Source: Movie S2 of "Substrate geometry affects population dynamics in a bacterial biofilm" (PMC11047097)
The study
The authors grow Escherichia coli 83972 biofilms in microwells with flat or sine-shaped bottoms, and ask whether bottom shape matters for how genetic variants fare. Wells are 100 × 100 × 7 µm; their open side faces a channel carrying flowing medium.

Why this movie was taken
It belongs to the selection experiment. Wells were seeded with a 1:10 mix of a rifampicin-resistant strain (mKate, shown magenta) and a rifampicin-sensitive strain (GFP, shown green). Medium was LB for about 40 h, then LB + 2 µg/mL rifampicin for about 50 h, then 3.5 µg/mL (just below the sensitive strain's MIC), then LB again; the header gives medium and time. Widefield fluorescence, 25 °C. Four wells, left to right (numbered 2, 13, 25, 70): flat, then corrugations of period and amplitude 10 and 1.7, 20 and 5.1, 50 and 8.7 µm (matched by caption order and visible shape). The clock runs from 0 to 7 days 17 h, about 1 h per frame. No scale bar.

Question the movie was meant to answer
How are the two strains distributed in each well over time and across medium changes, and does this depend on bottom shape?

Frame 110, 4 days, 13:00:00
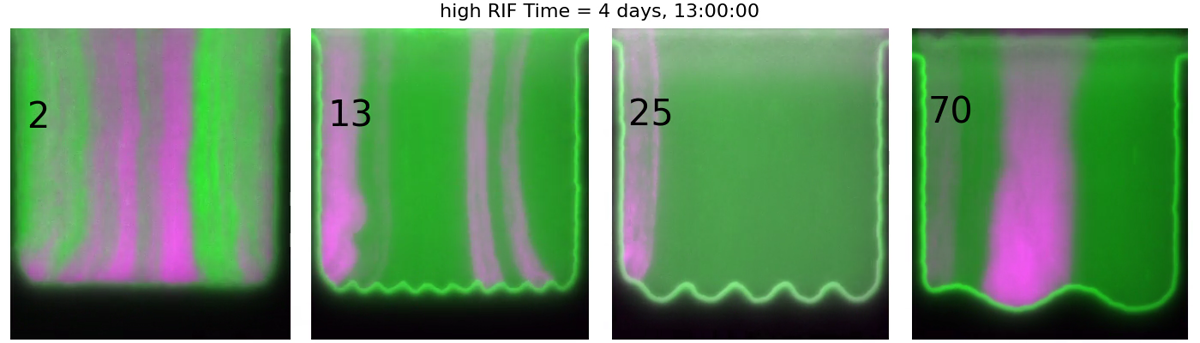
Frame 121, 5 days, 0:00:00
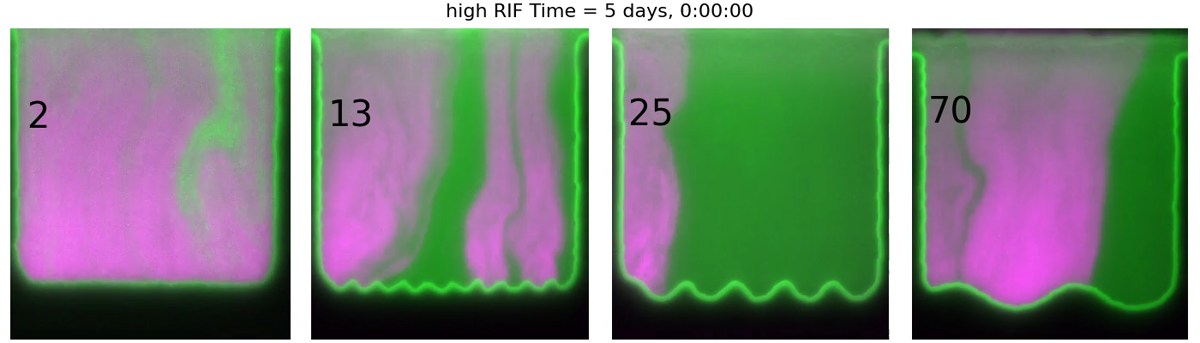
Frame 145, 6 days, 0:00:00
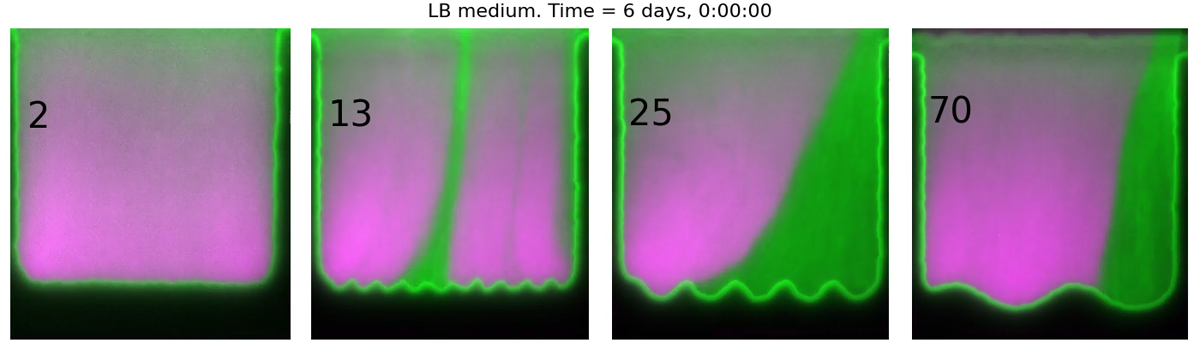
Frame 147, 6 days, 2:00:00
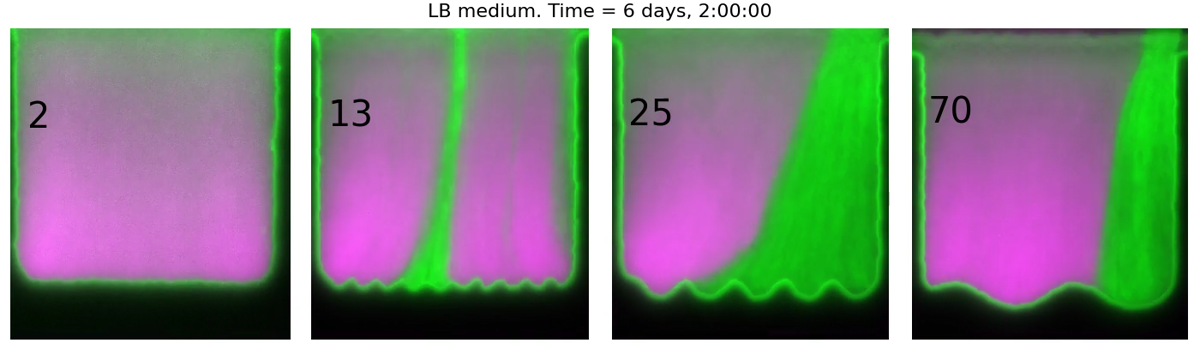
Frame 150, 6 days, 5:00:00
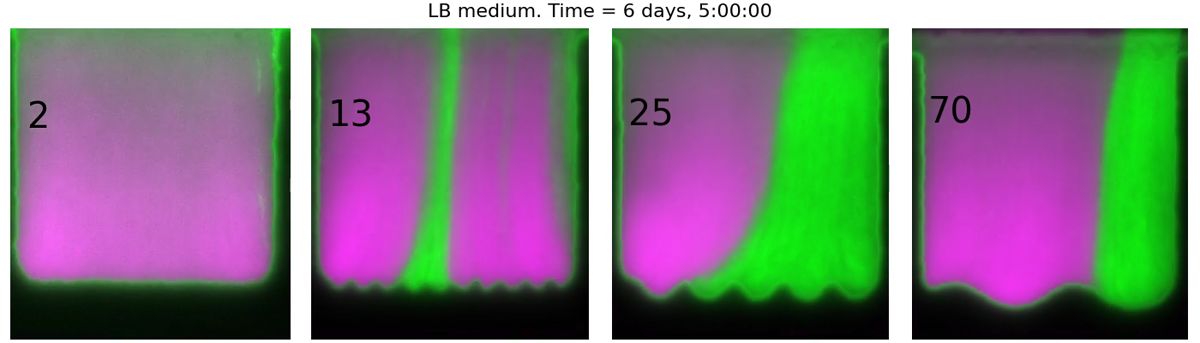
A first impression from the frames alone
Floor borders stall in corrugated wells under ongoing selection while the outlet is overrun; the flat floor is swept. Seen: mKate cells line almost the whole flat floor by 4 d 19-20 h and the last GFP sector is gone within about half a day. In well 25 mKate fills most of the mouth by 5 d 12 h, yet its floor border stays near the first crest. Well 70's border stops partway down the next trough's slope, and well 13's GFP sector keeps about two troughs. Inference: a root in a trough may be hard to invade sideways because cells there are pushed out along the local floor normal, so a resistant neighbour must advance against the trough's own outflow. Selection would then take the outlet and stop short of fixation. One well per shape and unequal starting mKate shares leave this open.

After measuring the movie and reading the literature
Ridged floors halt resistant bacteria; paper's main claim
In three ridged wells, resistant bacteria took over most of the outlet but stopped part-way along the floor, leaving sensitive cells rooted in the grooves; this is the source paper's own main result, already plotted there over many wells.

What cannot be settled comes first. These are four wells, one per shape, with unequal starting shares and only about seven frames of near-zero motion under the high-drug header. The cause of the stall in any single well is therefore inferred, and the reader's mechanism, outflow along the local floor normal, was not tested.

What is seen is clear. In the flat well the resistant share of the floor rises from 0.38 at frame 105 to 1.0 by frame 118. In the corrugated wells, 4 of 4 tracked floor borders slow from about 0.3-1.3 um/h to about 0-0.1 um/h. In wells 25 and 70 the mouth is overrun meanwhile: in well 25 the mouth border reaches 87 um while the floor border stays near 28. After drug removal, sensitive lanes refill from the floor in all three corrugated wells.

Several measurements go against a strict barrier. Well 13's left border crossed two crests, well 70's right border ended 10 um past one, and a fifth border, well 70's left, did not stall. Stall positions are no closer to crests than chance (p = 0.43). In neutral Movie S1, borders moved 1 um or less in 23 of 26 cases at period 10 and 10 of 12 at period 20, but 1 of 5 at period 50 and 0 of 10 on flat floors. Period 50 thus looks little better than flat, as Fig. 4E also suggests for its shallower version. Depth measurements favour that version for well 70, so its surviving sector is weak evidence.

The best account is that short-period ridges restrict sideways movement in the root layer, while everything above is carried outward. This is the source paper's headline. It states the limit on fitter strains, plots the late plateau against the falling flat curve (Fig. 4C), shows these wells (Fig. 4D), counts sectors (Figs S8, S9), and shows flat wells starting at 0.1-0.4 resistant all fixing but one (Fig. S11A). In the one-step replicates (Fig. S10) period 20 retains most in 3 of 3; but replicate 3 was still falling when drug stopped, and period 10 was nearly swept in replicate 1.

What the paper lacks is only single-border tracking. Two of four borders slide back toward a crest after drug and two do not: a lead at most. Outside the source, the nearest work concerns strain borders in open channels and rough agar blunting selection.

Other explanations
1. Unequal starting share and chance. FOR: 38% resistant floor in the flat well against a thin corner sector in well 25; flat mean ends near 0.09, not 0, so some flat wells keep GFP (Fig. 4C); well 70's type is barely above flat (Fig. 4E). AGAINST: flat wells starting at 0.1-0.4 fix in all curves but one; Fig. 4E contrast for T20 A5.1 and T10 A1.7. About 15% overall, about 50% for well 70.

2. Drug phase too short. FOR: about 7 h of near-zero motion; well 25 still 0.12+/-0.10 um/h; replicate 3 still falling; crests had been crossed before. AGAINST: deceleration in 4 of 4 borders; plateaus of tens of hours in replicates 1 and 2. About 25%.

3. Resistant growth had stopped. FOR: growth slows with biofilm age (SI). AGAINST: flat mean falls over the same hours (Fig. 4C). My texture test could not decide. About 15% as contributor.

4. Adhesion of old sensitive cells. FOR: authors accept a role in flat wells. AGAINST: strong-adhesion model fits worse (Fig. 4F). About 15% as contributor.

5. Optical artefact (bright wall outline, GFP brightening after LB). AGAINST: ratio-gradient border found at seven heights, consistent near the floor except where the well-25 interface is slanted; no duplicate frames. Under 5%.

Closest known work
PMC11047097 (source, opened): same wells, same observation and conclusion. Left as new: only the track of 4 single borders against floor slope.
PMC13674858 (opened by passages): nearest outside the source. Strain borders along lanes in open channels; most invaders are pushed out of the open ends, so strains of unequal growth rate coexist and the border moves in jumps. Differs: simulation, two open ends, no corrugated floor.
PMC6513619 (opened by passages): rough agar blunts selection by pinning the expanding colony front. Differs: the growth front is pinned, not a border inside a confined biofilm.
PMC10718426 (opened by passages): expulsion at open ends attenuates fitness effects; 1D theory.
PMC9128571 (abstract only): chip for resistance selection in E. coli biofilms; no floor geometry in the abstract.

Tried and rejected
Duplicate-frame check: none. Half-level border tracker replaced near the floor by the gradient tracker, because the well-25 interface is slanted. Texture correlation as a growth test: inconclusive. Automatic header detection: unreliable, replaced by viewing headers. First Movie S1 border script failed on the layout; a corrected one worked, but it misses low-contrast borders, found none in one flat well, and pairs each end border with the nearest earlier one, so large shifts may be mismatches. Crest-alignment tests gave p = 0.43 (stall) and 0.08 (end): not significant. Well 70's left border unusable after about f124. My earlier count of "18 or so" flat curves in Fig. S11A is withdrawn; overlapping colours prevent an exact count.

